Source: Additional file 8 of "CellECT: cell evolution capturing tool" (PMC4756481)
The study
The authors present interactive software that segments cells in 3D microscopy time series from the membrane or cell wall signal, using seed points such as detected nuclei, with user corrections.

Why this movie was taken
It illustrates the segmentation of one test dataset, Ascidian-18, a confocal time series of an embryo of the ascidian Phallusia mammillata, with membrane and nuclei channels, 18 time points and 26 slices per volume, from stage 15 to stage 21. No treatment is described. Single panel, one optical slice. The colours are not explained; probably green is membrane, red is nuclei and white is the computed segment borders. Frame interval and scale are not given.

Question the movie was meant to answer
Where does the segmentation place cell borders in this slice at each time point, and how do the embryo and its cells look over the series?

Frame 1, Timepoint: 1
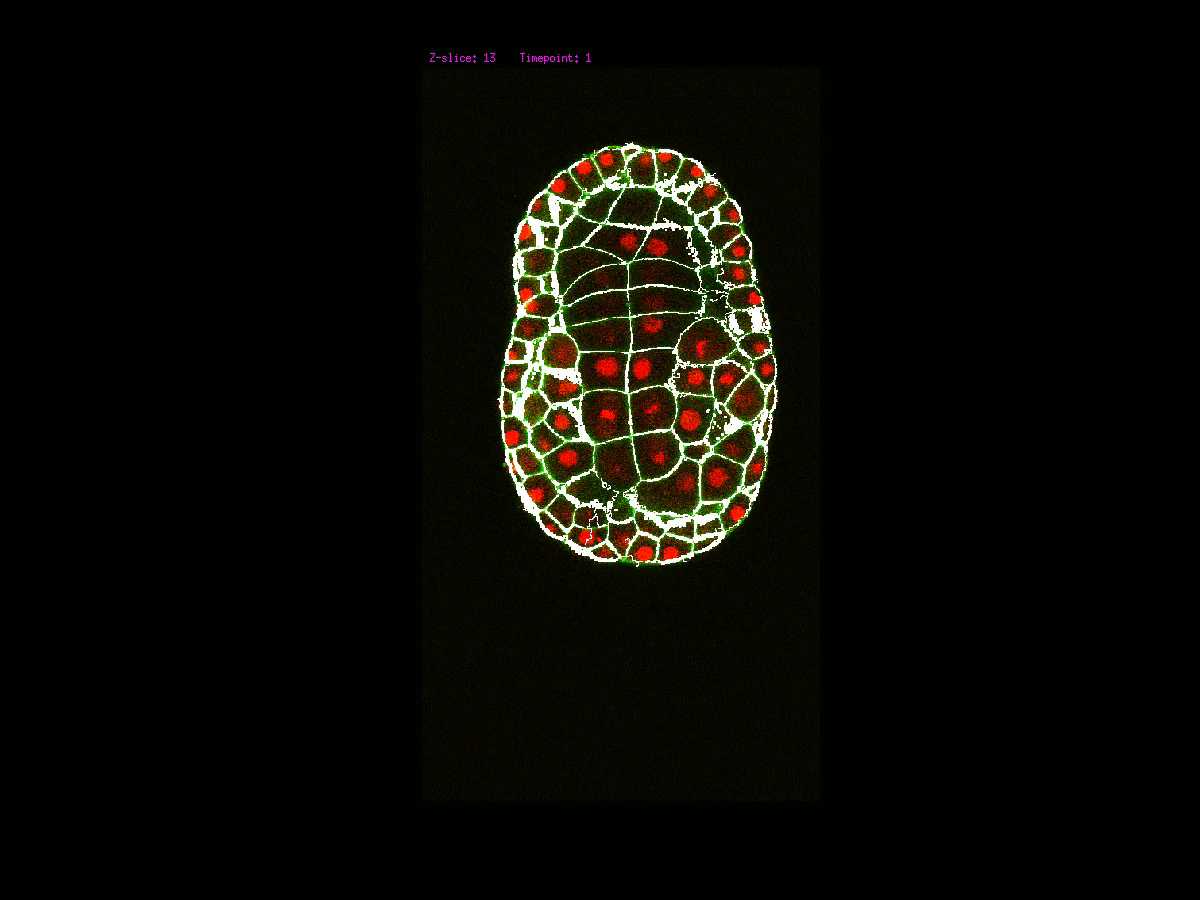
This is a *Phallusia* embryo at about stage 15, a neurula built from a few hundred cells whose lineages are nearly invariant. In ascidians, the epidermis encloses endoderm, muscle, mesenchyme, notochord and neural tissue. Between neurula and tailbud stages, the notochord cells normally intercalate and lengthen the tail, while divisions continue in only some lineages. The series follows this change to stage 21 and tests whether cell borders can be recovered from the membrane signal, with nuclei as likely seeds.

Here the embryo is still a compact oval with no tail. A single layer of small epidermal cells surrounds much larger internal cells, which meet along a straight midline and show the body's bilateral symmetry. Toward one end these cells are broad and flattened across the midline. They are probably endoderm, though notochord precursors are possible. Smaller flanking cells may be mesenchyme and muscle. I suspect the opposite end is the future tail, but one slice cannot prove it.

Many cells lack a bright nucleus, largely because this plane misses it. The computed borders follow most membranes, but become ragged or thick near the possible tail end and along the flanks, so those outlines should not be read as anatomy.

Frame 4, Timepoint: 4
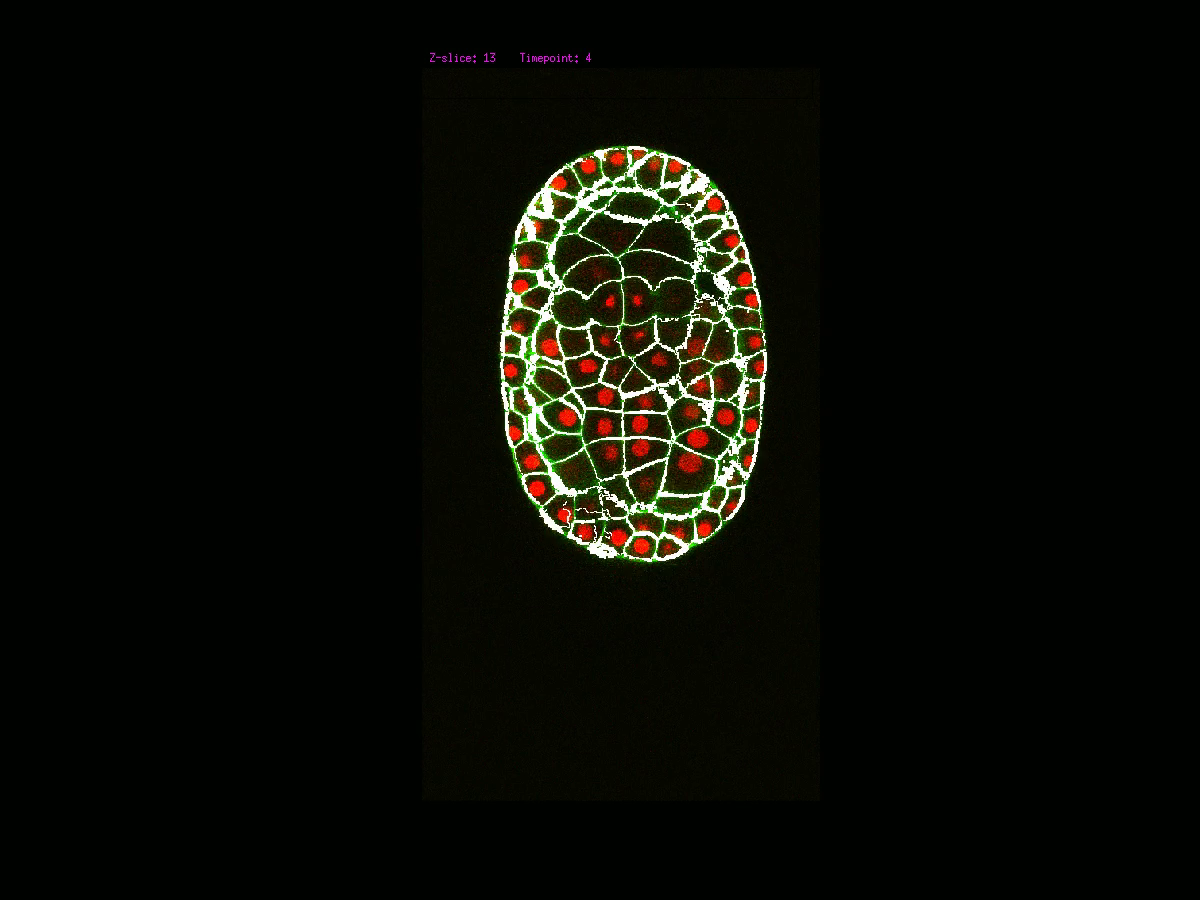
The midline cells are dividing in a wave that runs from the possible tail end toward the head, with left and right partners nearly in step. Pairs nearer the tail already had compact, irregular chromatin at timepoint 1, and by timepoint 2 new crosswise membranes had cut this region into shorter rows. The next pairs then condensed their chromatin, and by timepoint 4 their places are filled by smaller cells lying side by side. The pair just ahead is now pinched into two lobes per cell, with compact chromatin near the midline, consistent with cytokinesis. Still farther forward, cells remain large.

Spindles probably lay along the body axis in the rear and across it farther forward, matching the long axis of those flattened cells. The order suggests staggered cell-cycle timing or a regional signal. Such divisions favour endoderm for the forward cells, since notochord precursors normally finish dividing before they intercalate.

The flanks have smoothed into an even oval, but no tail has emerged.

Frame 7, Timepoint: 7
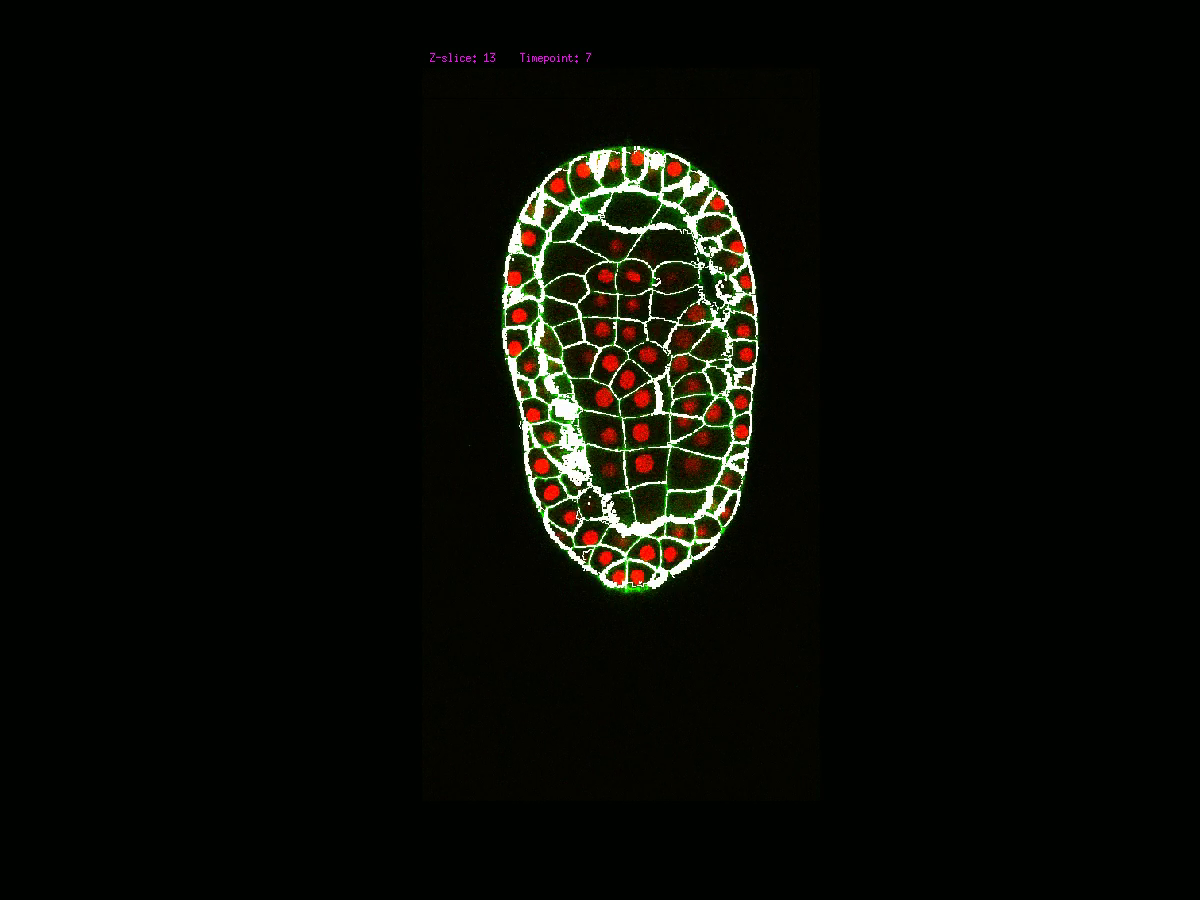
The embryo is starting to form its tail, which supports the earlier guess about which end is posterior. It is about 8% longer than at timepoint 4 while its rear half has narrowed, and by timepoint 7 one flank dips inward and the epidermis comes to a blunt point with two small cells at the tip. The large paired midline cells just inside also lengthen along the axis without visibly dividing here, so cell shape change probably contributes to the extension. The tip cells may be new daughters or may have moved into the plane.

Farther forward, the division wave advances one more row. The left cell pinches in two at timepoint 5, while its right partner is rounded with condensed chromatin only at timepoint 6. By timepoint 7 four cells lie abreast, so left and right are less synchronous than I said.

Behind them, at mid-body, a cell sits wedged on the midline between partners. It can be followed back to the small inner daughter of the oblique division on the right side around timepoints 3–4, so this is repacking after division and not evidence of notochord intercalation. The solid patch along the left flank is failed segmentation over crowded or obliquely cut membranes.

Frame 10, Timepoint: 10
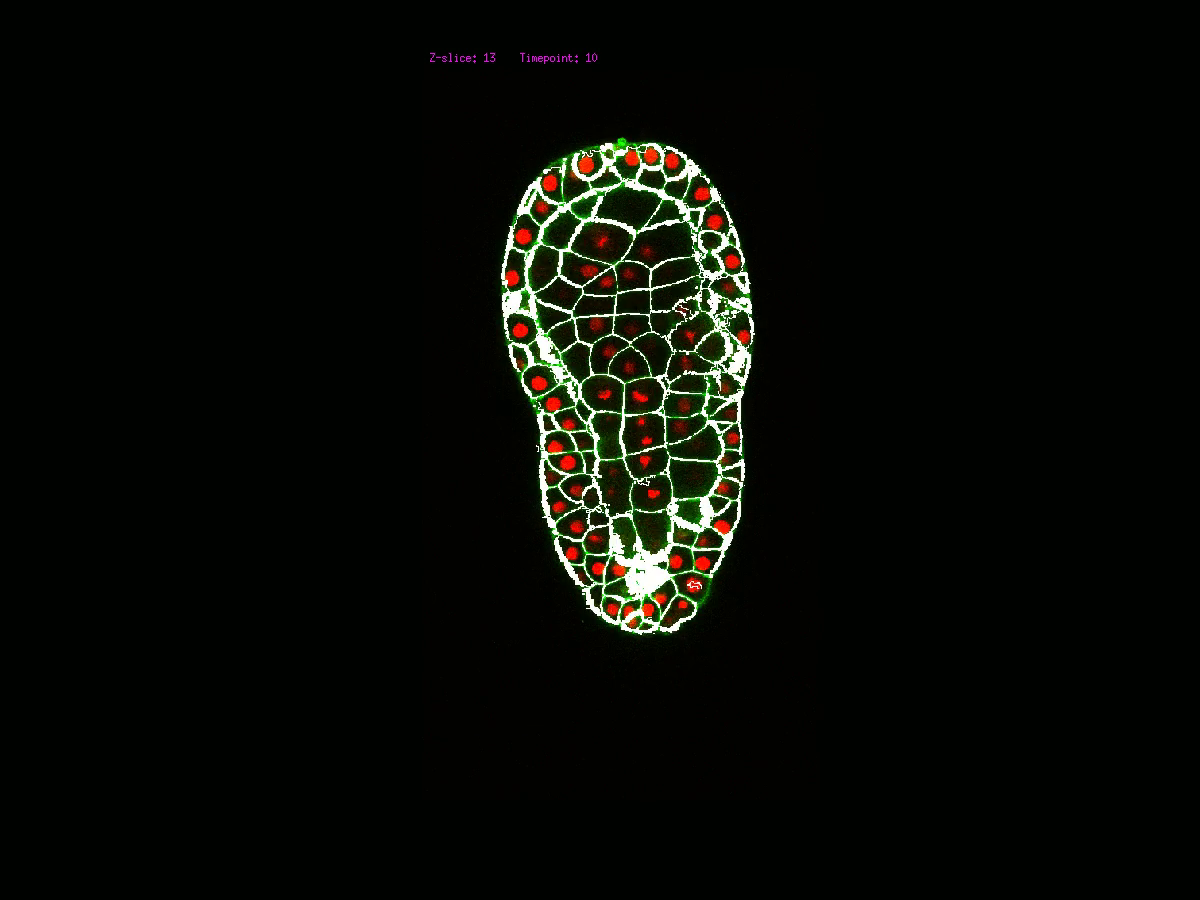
The tail is now clearly set off from the trunk, and a new round of division is running through its midline cells. Both flanks indent at the trunk–tail junction, while the rear body narrows and lengthens. Reshaping is under way by timepoint 8, before these mitoses appear, so division alone does not drive it.

The clearest divisions are in one column of the paired midline cells. The rear cell has condensed chromatin at timepoint 9; by timepoint 10, its place holds two chromatin masses separated by a crosswise border. The cell ahead now has two separated masses, suggesting anaphase, and the next pair forward has compact chromatin, probably metaphase. This repeats the rear-to-front order, with these spindles along the body axis, so daughters are added lengthwise.

The earlier division wave has meanwhile kept moving through the front trunk. A broad left cell there is in anaphase, with a furrow, at timepoint 9, and by timepoint 10 it is two cells and the cell just ahead has rounded up with condensed chromatin.

These divisions weaken a notochord identity for the tail midline cells and favour endodermal strand, although nerve cord remains possible. The wedged mid-body cell persists and now rounds with compact chromatin. The solid patch inside the tail tip is segmentation failure.

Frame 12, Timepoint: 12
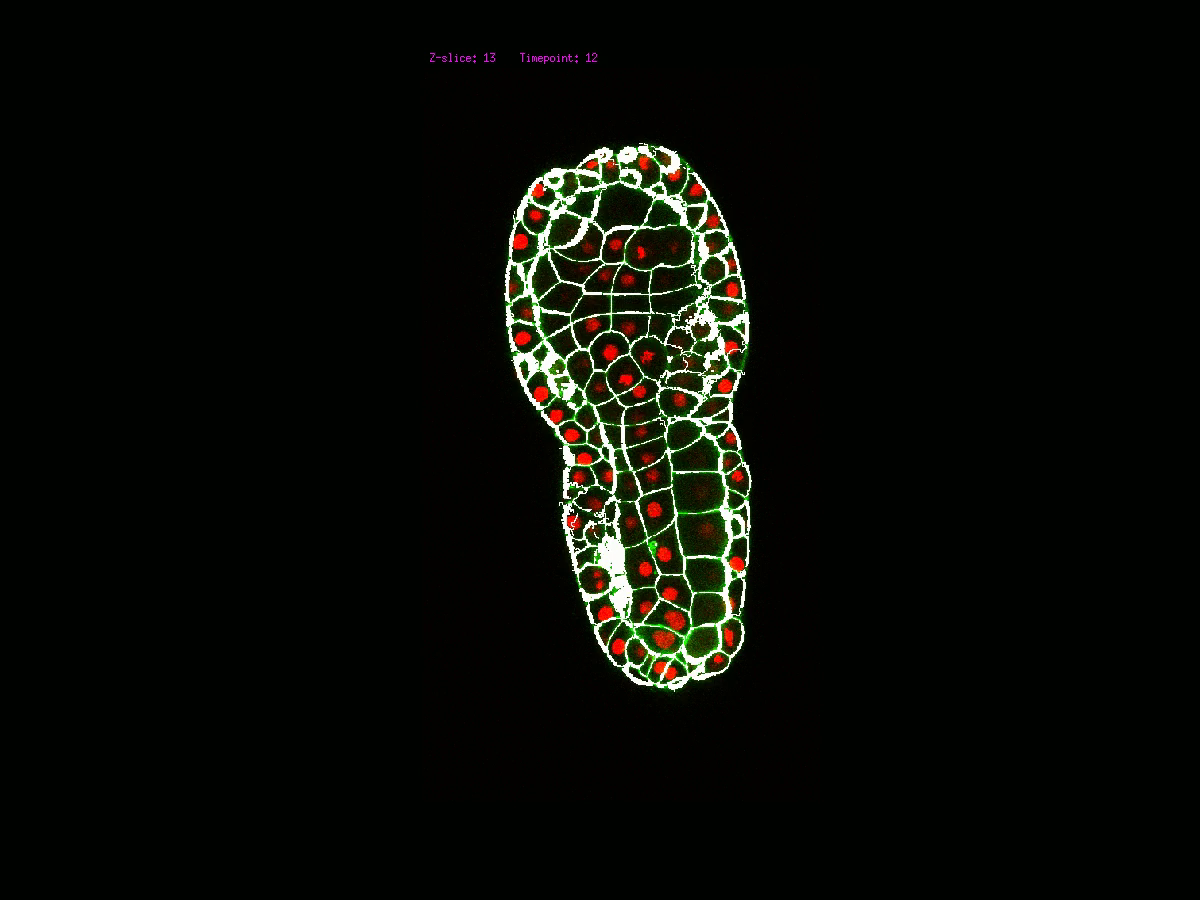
The tail keeps lengthening as the midline divisions finish and the midline daughters settle end to end. By timepoint 11, the column in mitosis at timepoint 10 is a stack of shorter cells with interphase-like nuclei, supporting endodermal strand. Division continues farther forward: at the trunk base, cells have rounded and condensed their chromatin by timepoint 12. In the front trunk, the first wave is still advancing: the left cell, rounded at timepoint 10, appears divided at timepoint 11 while its right partner has condensed chromatin, then pinches into two lobes by timepoint 12, so left again leads right.

A file of large cells with faint nuclei lines one tail flank. They are probably muscle, which in ascidians stops dividing early (PMC3946487) and flanks the notochord. Two or three of them already lay there at timepoints 10 and 11; by timepoint 12 the file extends to about five, nearly to the tail tip. The longer, one-sided file, together with new cells at the tip, suggests the tail has bent or rolled through the plane, so some of the rearrangement is not cell movement. The epidermis is also proliferating: a rounded tail cell holds two chromatin masses.

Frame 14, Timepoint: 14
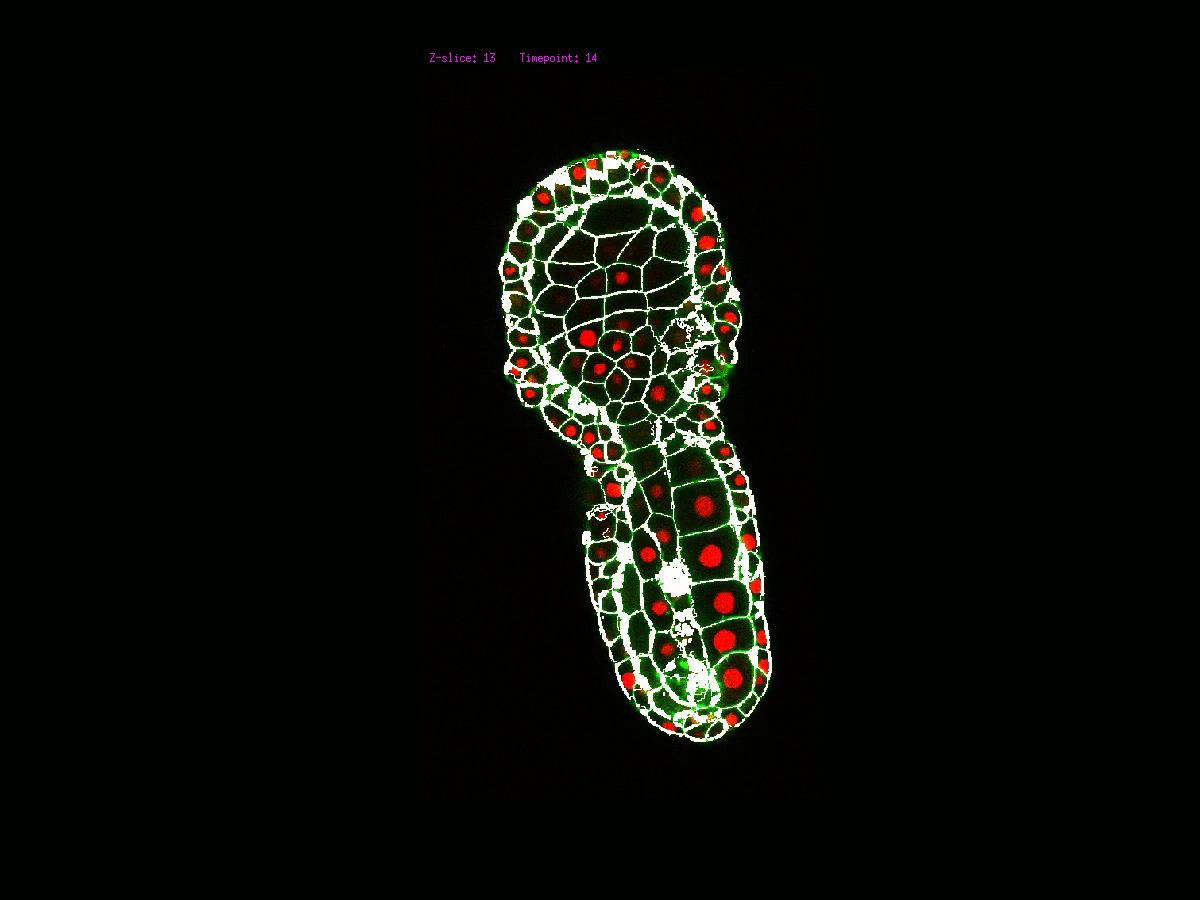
The tail keeps lengthening, and a new round of division finishes at the trunk base. There, several rounded cells carry compact or irregular chromatin at timepoint 13; by timepoint 14 a cluster of smaller polygonal cells with rounder, interphase-like nuclei takes their place. These daughters pack irregularly, so the strict paired-row arrangement is breaking down here.

In the tail, the large flank cells now show big round nuclei. Their number stays at about six and I see no mitosis, so the nuclei probably became visible because the plane now cuts through their centres. This fits postmitotic muscle. A second file of large cells, with no clear nuclei in this plane, appears inside the opposite epidermis, probably the matching muscle band grazed by a tilted section.

Between them, one midline column remains clear, but its neighbour gives way abruptly to a narrow strip that the computed borders fill in solid white. The same slice without computed borders shows fine crosswise membranes and small nuclei in that strip. These are probably the edges of thin notochord cells stacked along the tail axis, just entering the plane. So the midline cells have not been lost: the bending or rolling tail is exposing the layer beneath them.

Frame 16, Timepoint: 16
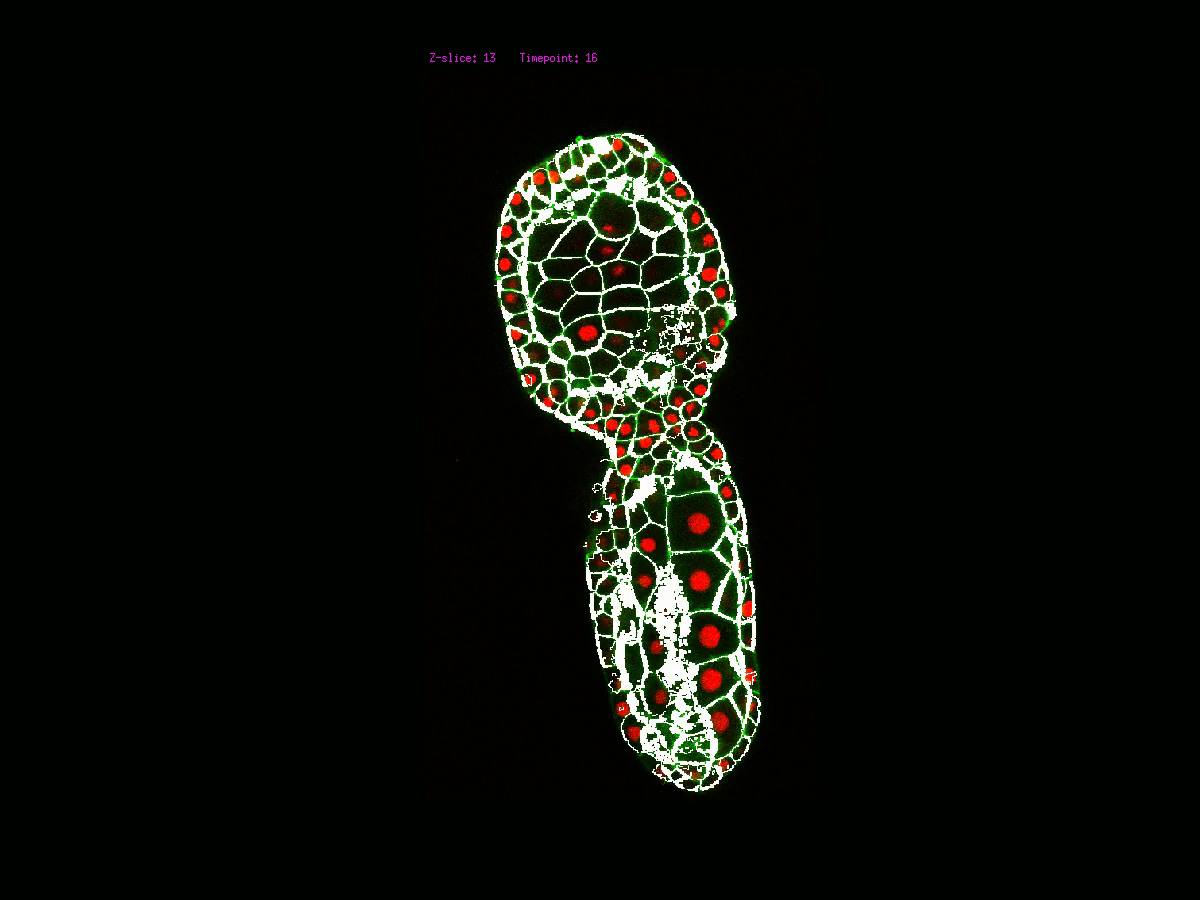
The tail keeps lengthening, and its cells stretch rather than multiply. The same five large flank cells, probably muscle, keep round interphase nuclei without visible mitosis, yet their nuclei move steadily apart, by about 14% over two timepoints, while the whole embryo in this slice lengthens by about 11%. The midline cells are also drawn out along the axis and fall nearer to single file. The solid white strip beside them now runs along much of the tail. Without computed borders it is a ladder of closely spaced crosswise membranes, probably the edge of the stacked notochord. Notochord extension may stretch the muscle. In *Ciona*, muscle cells also elongate without changing neighbours, carry polarized protrusions, and are needed to complete tail extension (PMC1934933), so their role need not be passive.

The muscle borders become oblique, and triangular profiles appear between muscle and epidermis, probably cells of an adjoining muscle row interlocking with this one.

At the trunk–tail junction, a patch of small nucleated cells crosses the narrowing neck by timepoint 16, replacing the polygonal cluster seen at timepoint 14. Their resemblance to epidermis suggests that a deepening groove, formed as the tail flexes, has brought surface cells into this slice; mesenchyme is possible. So sudden proliferation is unlikely. In the front trunk, one broad midline cell rounds up, perhaps before division.

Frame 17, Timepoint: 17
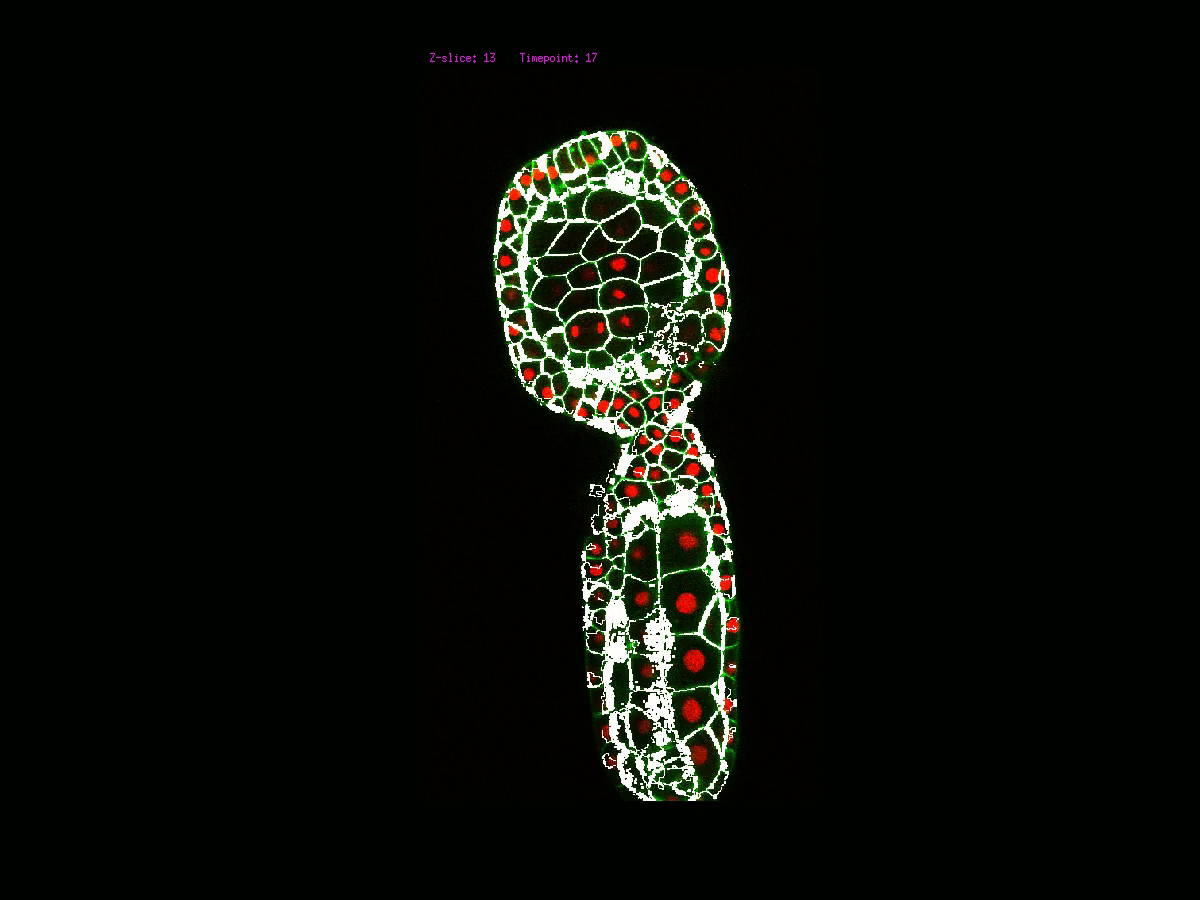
The rear trunk has begun another round of division in its large internal cells, probably endoderm. The left cell whose nucleus was bright and single at timepoint 16 now holds two separate chromatin masses side by side with no border between them, consistent with late anaphase and a spindle across the body axis. Its right neighbour has small, irregular, condensed chromatin, so left again appears to lead right. Two midline cells just ahead have brighter nuclei, either entering mitosis or better centred in the plane.

The tail keeps stretching and swings more nearly into line with the trunk. The five probable muscle nuclei remain single and round, but their file spans about 7% more, continuing elongation without visible division. The whole file also sits farther from the trunk, with more small nucleated cells between them. This may combine axial growth with bending through the plane. The tail tip now reaches the image edge, so total length can no longer be measured.

